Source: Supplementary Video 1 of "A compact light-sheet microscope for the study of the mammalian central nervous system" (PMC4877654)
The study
The authors build a compact light-sheet fluorescence microscope with both objectives at 45° to the horizontal, and test it on living neurons in rat hippocampal brain slices.

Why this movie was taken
It is an example XYZT recording, meaning a volume scanned repeatedly over time. It was taken in the basal dendritic arbour of a large, living pyramidal neuron in the CA3 region of an organotypic rat hippocampal slice. The neuron was filled with Alexa Fluor 488, a dye that shows cell shape and is not a calcium sensor, and imaged with the 488 nm laser and 40× objective. No drug or stimulus is mentioned. Images were taken every 10 ms while the stage moved the sample continuously in Z at 1 µm per 10 ms. After 20 images the stage returned rapidly to its start, and the cycle was run 20 times in total. Changes within a cycle therefore include changes of depth. The file's 721 frames do not match the 400 images described, so playback timing is unsure. The first and last frames are black. Scale bar 20 µm.

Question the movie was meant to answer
What can be seen of the dendritic arbour when a volume is scanned repeatedly at this speed, and how does the picture compare between depths and between cycles?

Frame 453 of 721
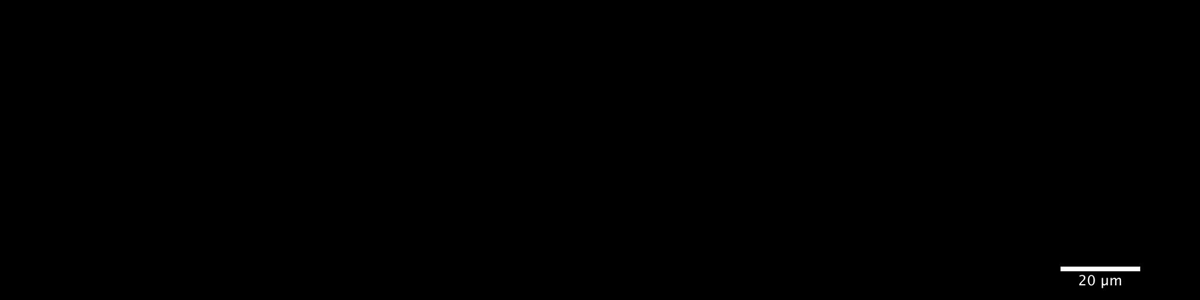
The living system is a large CA3 pyramidal neuron in an organotypic rat hippocampal slice, and the part being scanned is its basal dendritic arbour. In CA3, basal dendrites branch from the base of the soma into stratum oriens, where their spines receive excitatory input, largely from other CA3 pyramidal cells; the branches carry the resulting synaptic currents to the soma and axon. Alexa Fluor 488 diffuses through the cytoplasm, so its brightness reports how much dye-filled cell volume lies in the light sheet, not calcium or firing. With no stimulus mentioned, the experiment asks how much of the arbour a 20 µm sweep, taking about 0.2 s, can capture, and whether each depth looks the same on the next cycle. Spine remodelling usually takes seconds to minutes or longer, so branches that come and go within one sweep would most likely be entering and leaving the sheet.

At this moment the neuron's state cannot be read: no dendrite, spine or tissue background appears, even after 16-fold brightening. Since even a plane between branches would probably show some haze from the dye or slice, a blank or unilluminated frame, or a clipped display, seems likelier than an empty depth. The darkness is no evidence that the cell lost its dye or died.

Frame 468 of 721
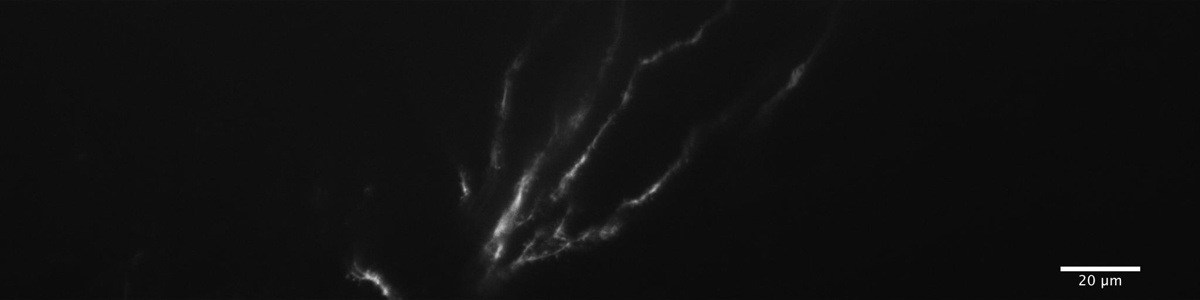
The neuron is intact and filled with dye: its basal dendrites fan out from a convergence point near the lower edge, where the soma or a parent trunk probably lies just outside the view. This supports reading the earlier darkness as a blank frame, because branches tens of micrometres long could not grow within a scan this fast.

The broadest, brightest process could be one proximal dendrite, or several branches lying together within the sheet, while thinner ones fork beside it and run outward, spreading the cell's input-collecting surface through the neuropil. Short side projections give several branches a ragged edge and are probably spines, sites of excitatory synapses, though blur leaves many unresolved.

Dye is continuous in a living dendrite, so the branches that fade, stop and reappear are most likely slanting through the thin sheet rather than broken or beaded by injury. The separate bright process to the left may join this arbour at another depth. One depth cannot show whether the cycles match.

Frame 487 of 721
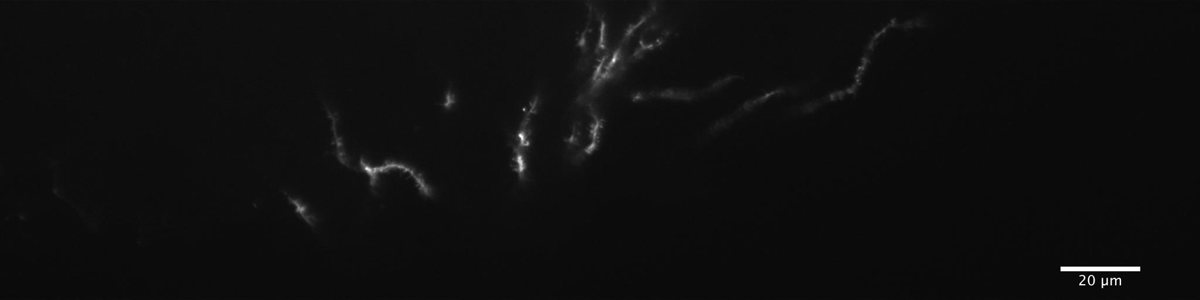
The neuron shows no sign of growing or retracting. The sweep is passing through its basal arbour, and each slanting dendrite crosses the sheet at a steadily shifting place. At 1 µm per image this would cover nearly the full 20 µm depth in about 0.2 s, although the playback timing is uncertain.

The broad bright process separates into several roughly parallel, spiny branches, so it was a bundle of dendrites lying together rather than a single trunk. The basal ends of most branches retreat from the lower edge as the sweep goes on, although small features stay in place and the view as a whole does not slide. Most branches therefore slope the same way through the depth, and the soma or trunk probably lies below the view, near or before the start of the sweep. To the left, short pieces give way to a forked dendrite, showing how apparent isolation can reflect depth.

Knob-like and stalked projections now line several branches, strengthening their identification as spines; in CA3 these would mostly receive excitatory input from other CA3 cells (PMC3878388). The shifts are progressive, with no return to the earlier view, so this interval compares depths rather than cycles.

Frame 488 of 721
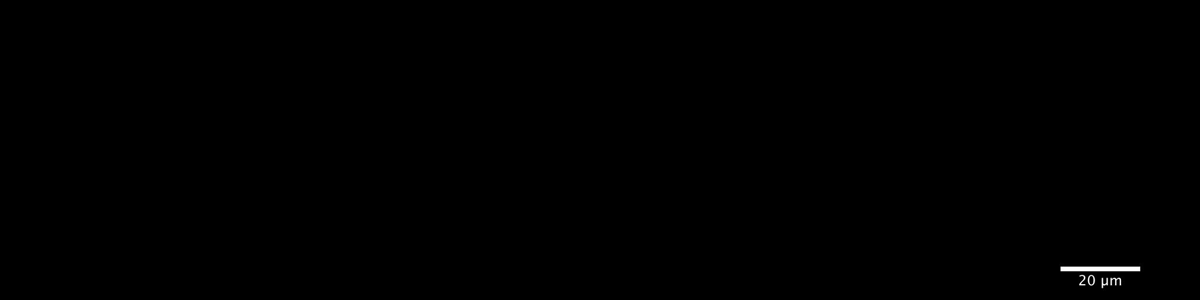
The living neuron shows no change that can be read here. Its whole arbour vanishes from one frame to the next, along with the faint background haze, and nothing returns with brightening. Bleaching, swelling or dye leaking from a damaged cell should act more gradually or unevenly, and a further 1 µm of depth should leave overlapping or blurred pieces of dendrite. The likeliest cause is that the sweep has ended and the display is blank while the stage returns.

The spacing supports this: frames 468 to 487 make 20 images, the stated sweep, and 20 cycles of about 36 frames would nearly account for the file's 721. Dark gaps of about 16 frames are therefore probable, which also fits the earlier blank.

At the last depth before the gap, the dendrites still carried stalked spines, and a small detached dot less than 2 µm from the central dendrite was probably a spine head whose thin neck was unresolved or outside the sheet. Comparing cycles must wait for the next sweep.

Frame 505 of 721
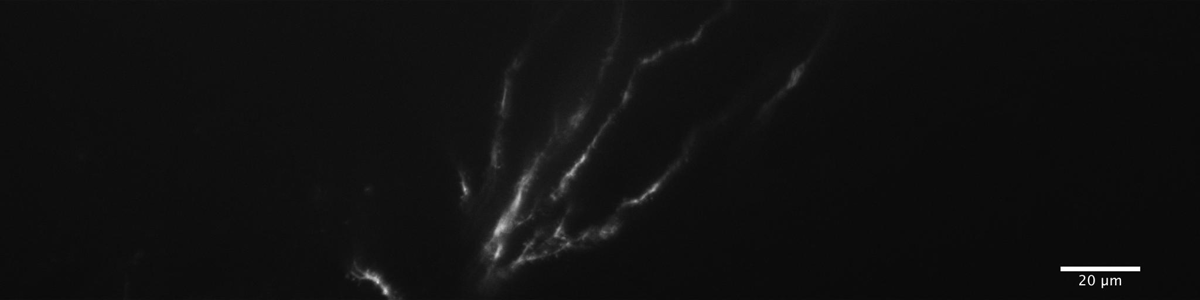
The neuron has come through the gap with its basal arbour intact, which settles that the darkness was not dye loss or cell damage. The dendrites again fan from a convergence near the lower edge, with the broad bright process, thinner branches beside it and the separate process to the left, much as at the start of the last sweep. The sheet has probably returned to within about 1 µm of the same depth in a new cycle, and the gap of at most 17 frames fits the estimated 36-frame period.

This is the first comparison between cycles: the main branches keep their layout, as expected of dendrites held by cytoskeleton and surrounding neuropil over so short a time. No obvious swelling or beading suggests light damage.

Near the base, thin processes appear to form a mesh. Dendrites do not normally fuse into loops, so these are probably branches and long spines overlapping within the sheet's thickness. The match reaches finer detail too: about four in five spine-sized bright points lie where they did early in the last sweep, so many small structures, probably including spines, have also stayed in place.

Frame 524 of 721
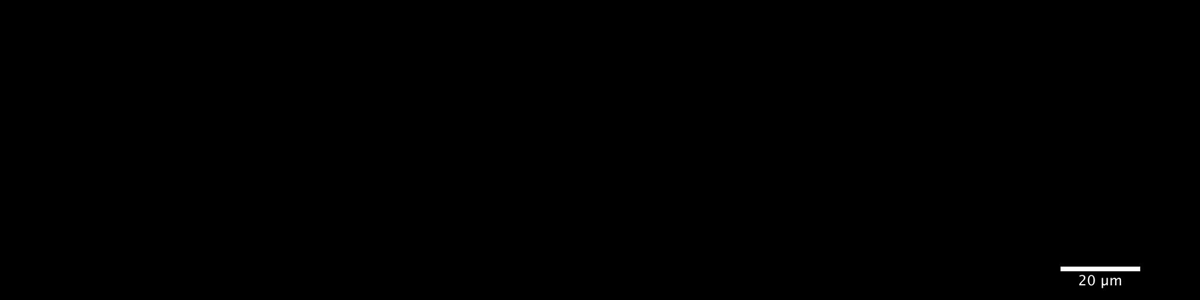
The neuron has kept its basal arbour in place while a second sweep passes through it. The broad bright process again separates into spiny branches, and short pieces to the left again give way to a forked dendrite, in the same order as last cycle. Growth would not repeat itself this way, so the changes within a sweep reflect depth, and the main branches are stable between cycles. The mesh near the base opens into separate, partly curved branches, supporting overlap rather than fusion.

Just before the blank, the short dendrite beside the broad process has shrunk to an isolated bright spot after shifting steadily along its course, as expected of a dendrite crossing the sheet steeply. The smaller dot beside the central dendrite, the probable spine head, also returns at the end of this sweep, in the same place but dimmer.

The present darkness arrives on the 36-frame schedule, so it probably marks the stage's return and says nothing about the cell. At the last depth only about half of the spine-sized points coincide with those of the previous sweep, probably because the sheet stops roughly 1 µm away; matching spines needs nearly identical depths.

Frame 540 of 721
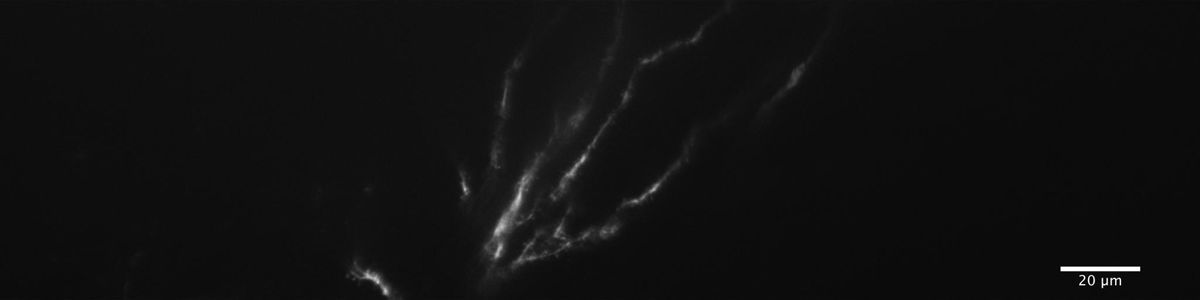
The neuron's basal arbour returns intact for a third sweep, with the dendrites again fanning from the same convergence, the thick bright process in the middle and the separate process to the left. It arrives 72 frames after the similar view at frame 468, exactly two of the estimated 36-frame periods, so the sheet is probably back at the start of its depth range. The branches did not regrow during the gap.

Near the base, the thin processes form a mesh again, as they did early in the last cycle. That makes a passing blur unlikely and fits fixed branches and spines overlapping within the sheet.

The dendrites remain ragged with probable spines, without obvious beading or swelling, so repeated illumination has caused no visible injury. This is a modest test: at the stated speed these cycles may span only about a second, too short for much spine remodelling or slow light damage to show.

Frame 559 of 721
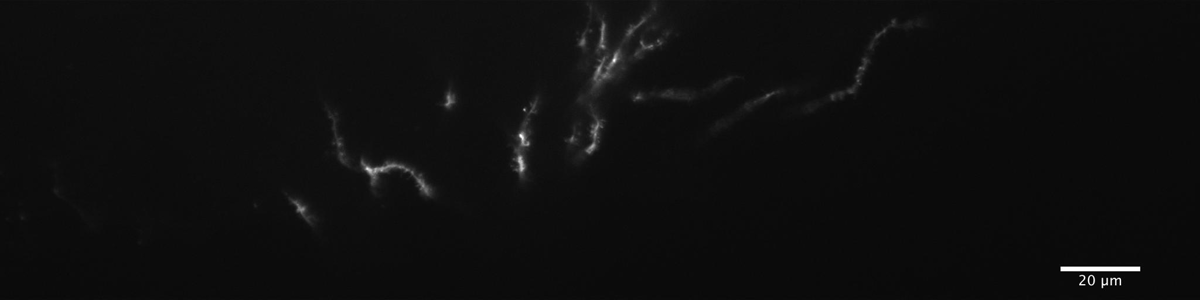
The neuron's dendrites stay put while a third sweep cuts through the arbour, with the broad bright process again separating into spiny branches. This is the 20th image of the sweep, so it should match the depth of frame 487, and the main layout is the same, showing the branches stable over three cycles.

The forked dendrite to the left now looks less simple. Two pieces, one continuing from the left process and one starting beside the main bundle's base, approach with depth and meet at the junction. Dendrites rarely form closed loops, so either two branches cross there, or one daughter runs back past the bundle without joining it.

Stalked spines line these thinner branches, and the detached dot beside the central dendrite, probably a spine head, is back where it was in frame 487. The isolated bright spot has small side projections, supporting a steeply crossing dendrite. About nine in ten spine-sized points at this depth lie within 0.4 µm of their places in frame 487, far more than chance, so most resolved spines appear to have kept their positions across two cycles.

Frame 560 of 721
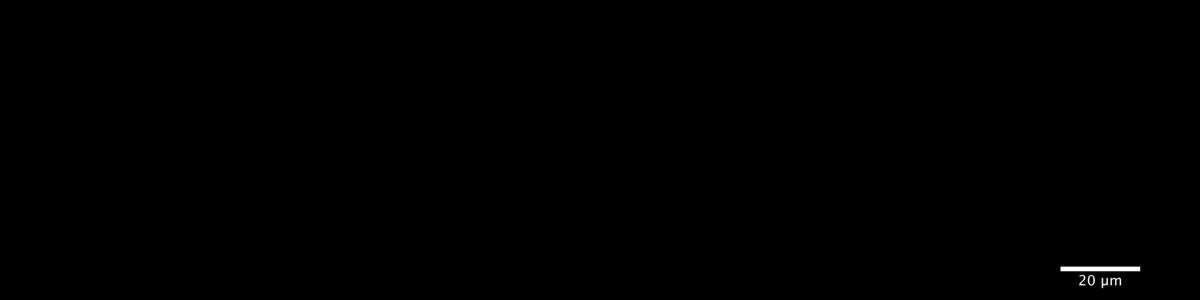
The neuron itself has probably not changed. Its whole basal arbour and the faint background haze vanish together in one frame, exactly 72 frames after the blank at frame 488, or two 36-frame periods. Loss of dye or membrane damage would have no reason to keep that schedule, so this is most likely the third stage return shown as a blank.

At the last visible depth, the dendrites were still continuous in outline and without obvious beading. Short and stalked spines stood out on both sides of the stretches in focus, while the hazier stretches looked nearly smooth. That contrast probably reflects how each dendrite slants through the sheet rather than real spine-free zones, so one plane would undercount the cell's likely excitatory inputs. The dark interval gives no information about the neuron's activity or its spines.

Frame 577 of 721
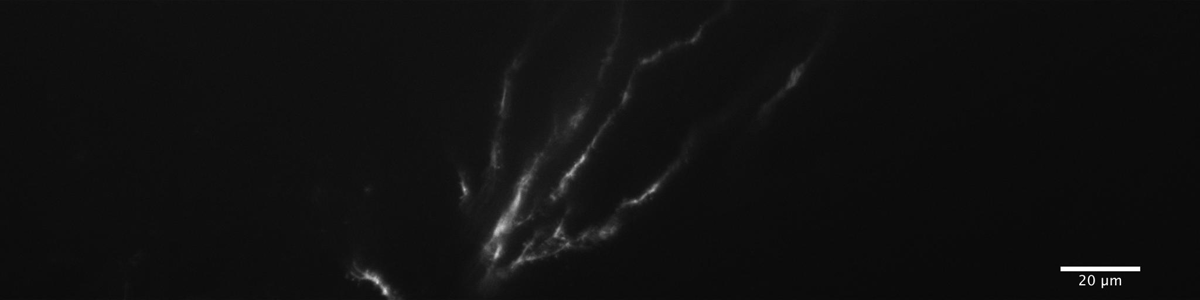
The neuron enters a fourth sweep with its basal arbour unchanged in layout: dendrites fan from the same convergence, with the separate process still to the left. This view comes exactly 72 frames after frame 505, so the sheet should be near the same depth two cycles later, at about the second image of the sweep.

The mesh near the base has returned at this stage of the sweep, so it belongs to this depth rather than to a passing event. Some of its thin strands carry small bumps, probably spines, which favours fine, overlapping dendritic branches over long spines alone. A thin process also leaves the side of the broad bundle, though whether it truly branches there is unclear.

The dendrite to the bundle's right ends abruptly before reaching the base, most likely because it slants out of the sheet. Dendrites remain ragged with probable spines and show no clear beading, so four sweeps have left no visible injury.

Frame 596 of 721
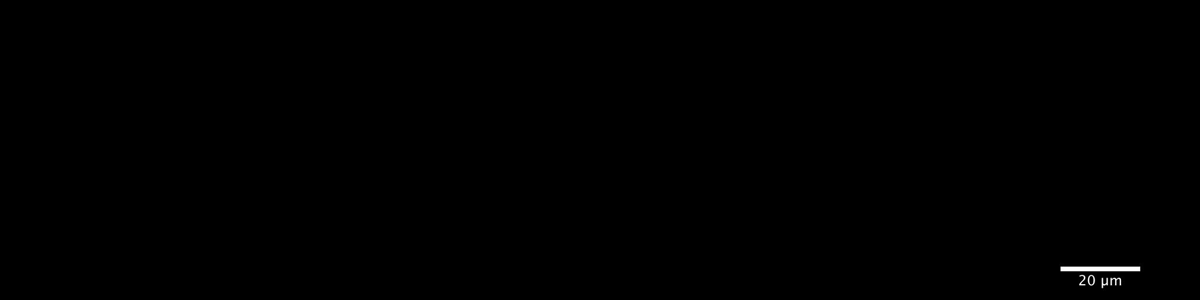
The neuron keeps its basal arbour fixed while a fourth sweep cuts through it, so the same sequence of branches appears again. The broad process separates into spiny dendrites, and the short dendrite to its left again shifts steadily and shrinks to a spot, further support for a dendrite crossing the sheet steeply.

Deeper in the sweep, the left process becomes a V whose arms part into two pieces, as expected when a sheet moves past a true fork into its diverging daughters. A similar V at the bundle's base opens, and its left arm moves progressively toward one of those daughters until the two meet. The piece beside the bundle therefore probably does arise at its base, which favours two branches crossing over my alternative of one daughter running past. Since both pieces seem to lead back to the same arbour, at least one of these apparent junctions is probably an overlap, and the images do not show which.

The sudden darkness fits the 36-frame schedule and probably marks another stage return, not a change in the cell. At the last depth about three quarters of the spine-sized points match frame 559, so most resolved spines still appear to be in place.

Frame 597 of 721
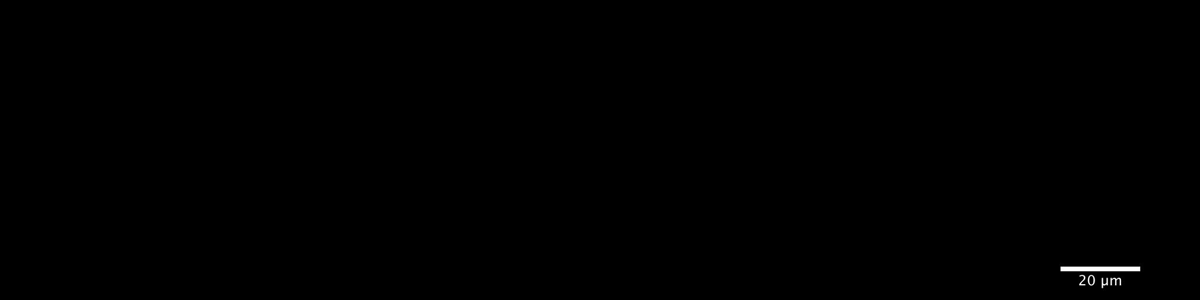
The neuron shows no readable change: its dendrites stay dark for a second frame, with no trace of dye or tissue haze even after brightening. This is what a continuing stage return predicts, so it says nothing about the cell's health, activity or dye content. The frame also falls exactly 144 frames, or four 36-frame periods, after the dark frame 453. That moment can now be placed in the same part of the cycle, strengthening the view that it was a routine blank rather than an empty depth in the arbour.

The neuron is presumably still there in the dark, since it came back with the same branch layout after each earlier gap. If the schedule holds, its basal dendrites should reappear near frame 612; their shape then, not this darkness, will test whether they remain stable.

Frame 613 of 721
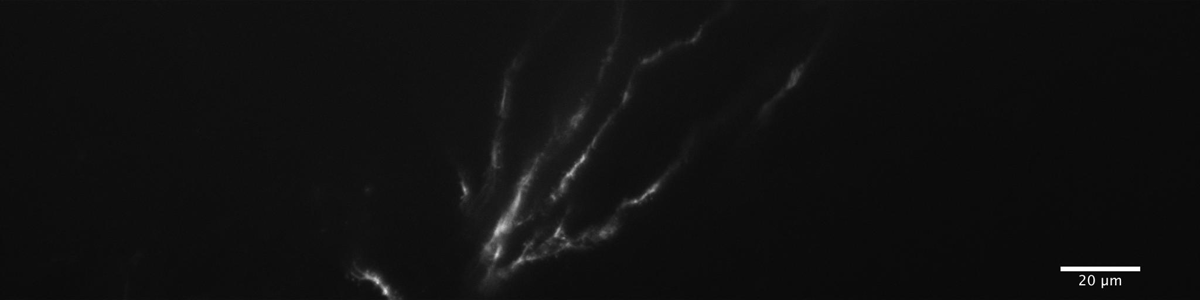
The neuron's basal arbour returns for a fifth sweep, passing the test set during the dark interval: the dendrites are back by frame 613, fanning from the same convergence with the separate process still to the left. This is 36 frames after the view at 577, and the sheet is at nearly the same depth again. The branches did not regrow; they stayed in place unseen.

Finer features recur too. The mesh near the base is back, with small bumps on its strands, and a thin process again leaves the side of the broad bundle. That process points roughly toward the abrupt lower end of the dendrite to the bundle's right, so it could be a dim, partly out-of-sheet link between them, though the gap leaves this a guess.

The dendrites remain ragged with probable spines and without clear beading, so this sweep adds no sign of light damage. About nine in ten spine-sized points lie where they did in frame 577, so the small projections seem as stable as the branches that carry them.

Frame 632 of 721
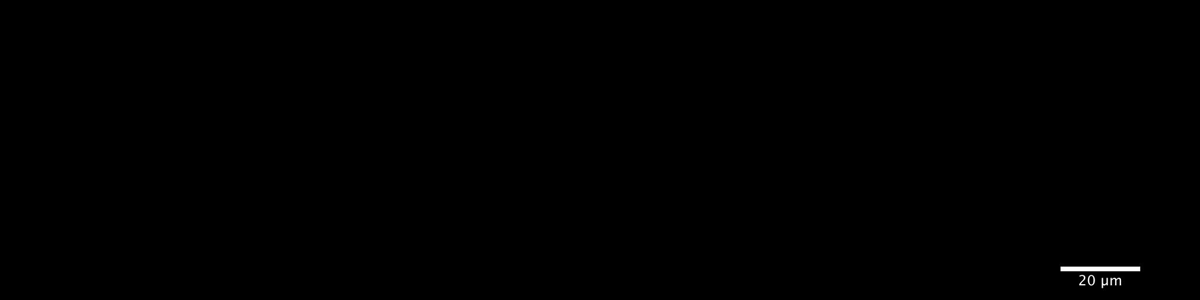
The neuron's basal arbour holds its layout through a fifth sweep, and a small V of spiny processes again opens at the bundle's base, its arms parting with depth as daughters of a fork would. The left process splits too, and its pieces move apart.

Many branches shift distally together with depth, yet spines and small dots stay in place while they are in focus and the view as a whole does not slide. The shared shift therefore reflects a common slope: most of the fan runs deeper as it leaves the base. A dendrite on the bundle's far right does the reverse, appearing distal end first and then toward the base, so it probably slopes opposite to its neighbours, spreading the cell's input sites in depth.

The thin process beside the bundle becomes a detached, spiny strand while the dendrite to its right fades outward, weakening my guess that it links them. The blank comes 144 frames after frame 488, as expected of another stage return.

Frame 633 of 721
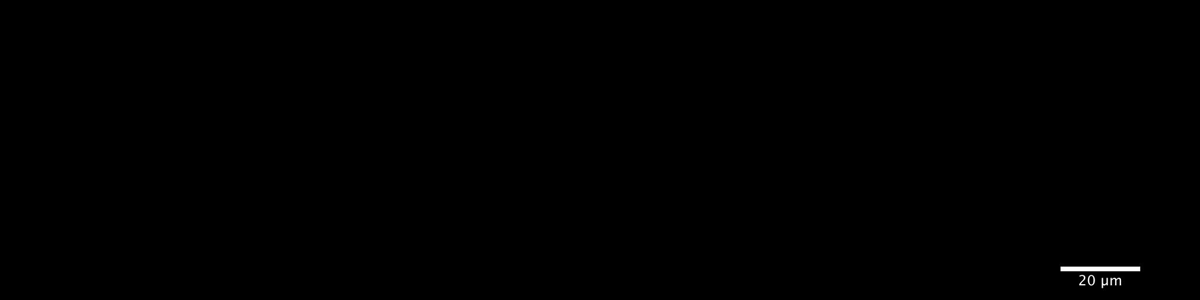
The neuron shows no readable change: its basal dendrites remain dark for a second frame, and brightening recovers neither dye nor tissue haze. This matches the dark frame 597 one 36-frame period earlier and frame 453 five periods earlier, so it is most likely the same stage return. It says nothing about the cell's dye content, health or activity.

The dendrites are presumably unchanged in the dark, since they came back with the same main layout after every earlier gap. On this schedule they should reappear near frame 648. A matching arbour would extend the evidence for stability to a sixth sweep, while new beading or swelling would be the sign to look for if repeated illumination were starting to injure the cell.

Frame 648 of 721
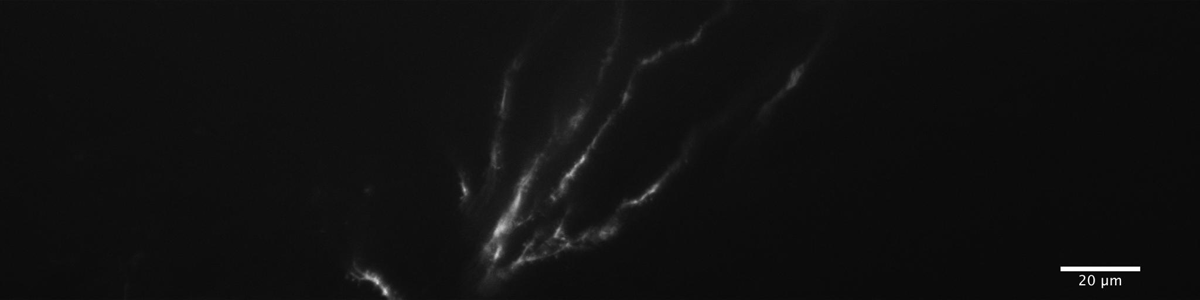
The neuron's basal arbour returns for a sixth sweep, as predicted, with the same fan of dendrites and the separate process still to the left. This view falls 180 frames, or five 36-frame periods, after frame 468, so the sheet is probably back at its first depth. Stability now extends across six sweeps, although at the stated speed that is still only a second or two.

Near the base, the mesh partly resolves into a thin process that appears to fork: one short, bumpy arm runs beside the bundle, while the other leads toward the dendrite on the lower right. That arm is probably this dendrite's route to the base, with the remaining strands being spines or overlapping branches. A short bright strand within the bundle's base also supports several processes lying together there.

The dendrites remain ragged with probable spines, and brightness varies along them without regular swellings, so the injury sign I named has not appeared.

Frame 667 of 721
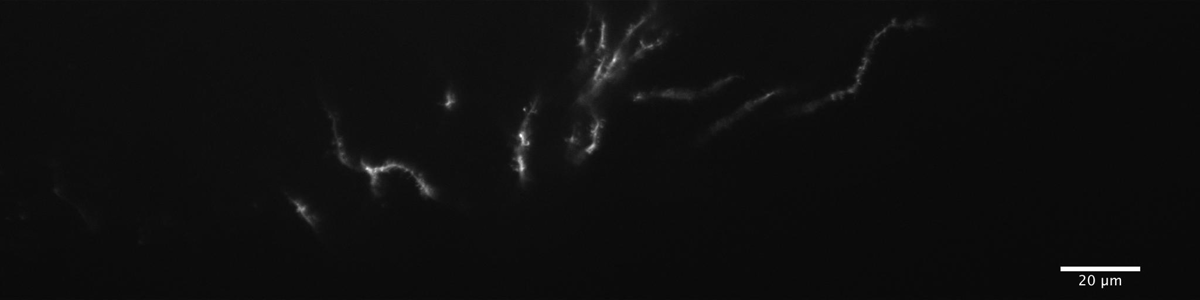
The neuron's basal arbour stays fixed through a sixth sweep, ending 180 frames, or five periods, after frame 487 with the same main layout. Early in the sweep, the separate far-right stretch and the lower-right dendrite join into one long branch that can be followed almost to the base, so they are probably parts of a single dendrite slanting through the sheet. This strengthens my guess about its route to the base.

Deeper down, the broad bundle resolves into spiny branches. The left arm of the V at its base again shifts away and meets the forked dendrite, though two crossing branches lying within the sheet's thickness could look joined.

The small detached dot beside the central dendrite is back where it stood at the end of earlier sweeps, including frames 487 and 559, to within about 0.3 µm. It is probably the same spine head each time. Nearly nine in ten of the spine-sized points around the arbour also match frame 595, so this dot is one of many small structures that hold their places between cycles, as expected over so short a time.

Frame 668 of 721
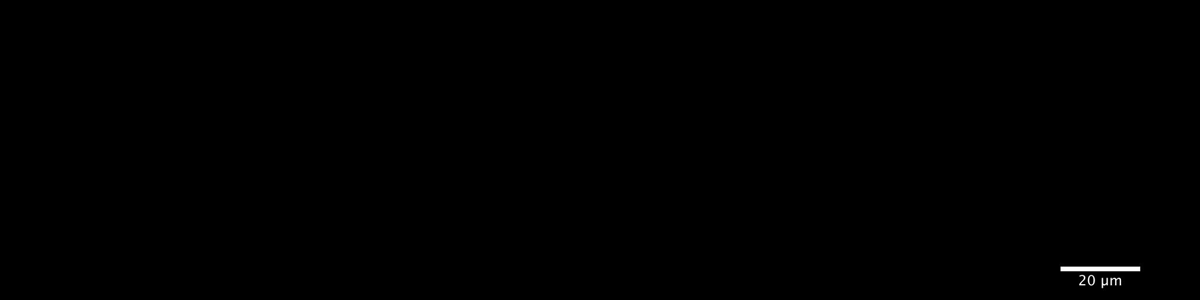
The neuron shows no readable change: its whole arbour and the background haze vanish together in one frame, with nothing recovered by brightening. This comes five 36-frame periods after the blank at frame 488, so it is most likely the sixth stage return rather than loss of dye or injury.

At the last visible depth, the curved dendrite at the bundle's base carried spines along both sides. Beside it, a small bright spot had projections radiating in several directions, as expected of a spiny dendrite cut nearly end-on. A few micrometres earlier in the sweep the two pieces converged in a V, and the haze still below both is its fading tip, so they probably belong to one fork or overlap there. The detached dot beside the central dendrite still had no visible neck, so calling it a spine head remains provisional, though its return to the same point in each sweep shows it is a fixed structure.

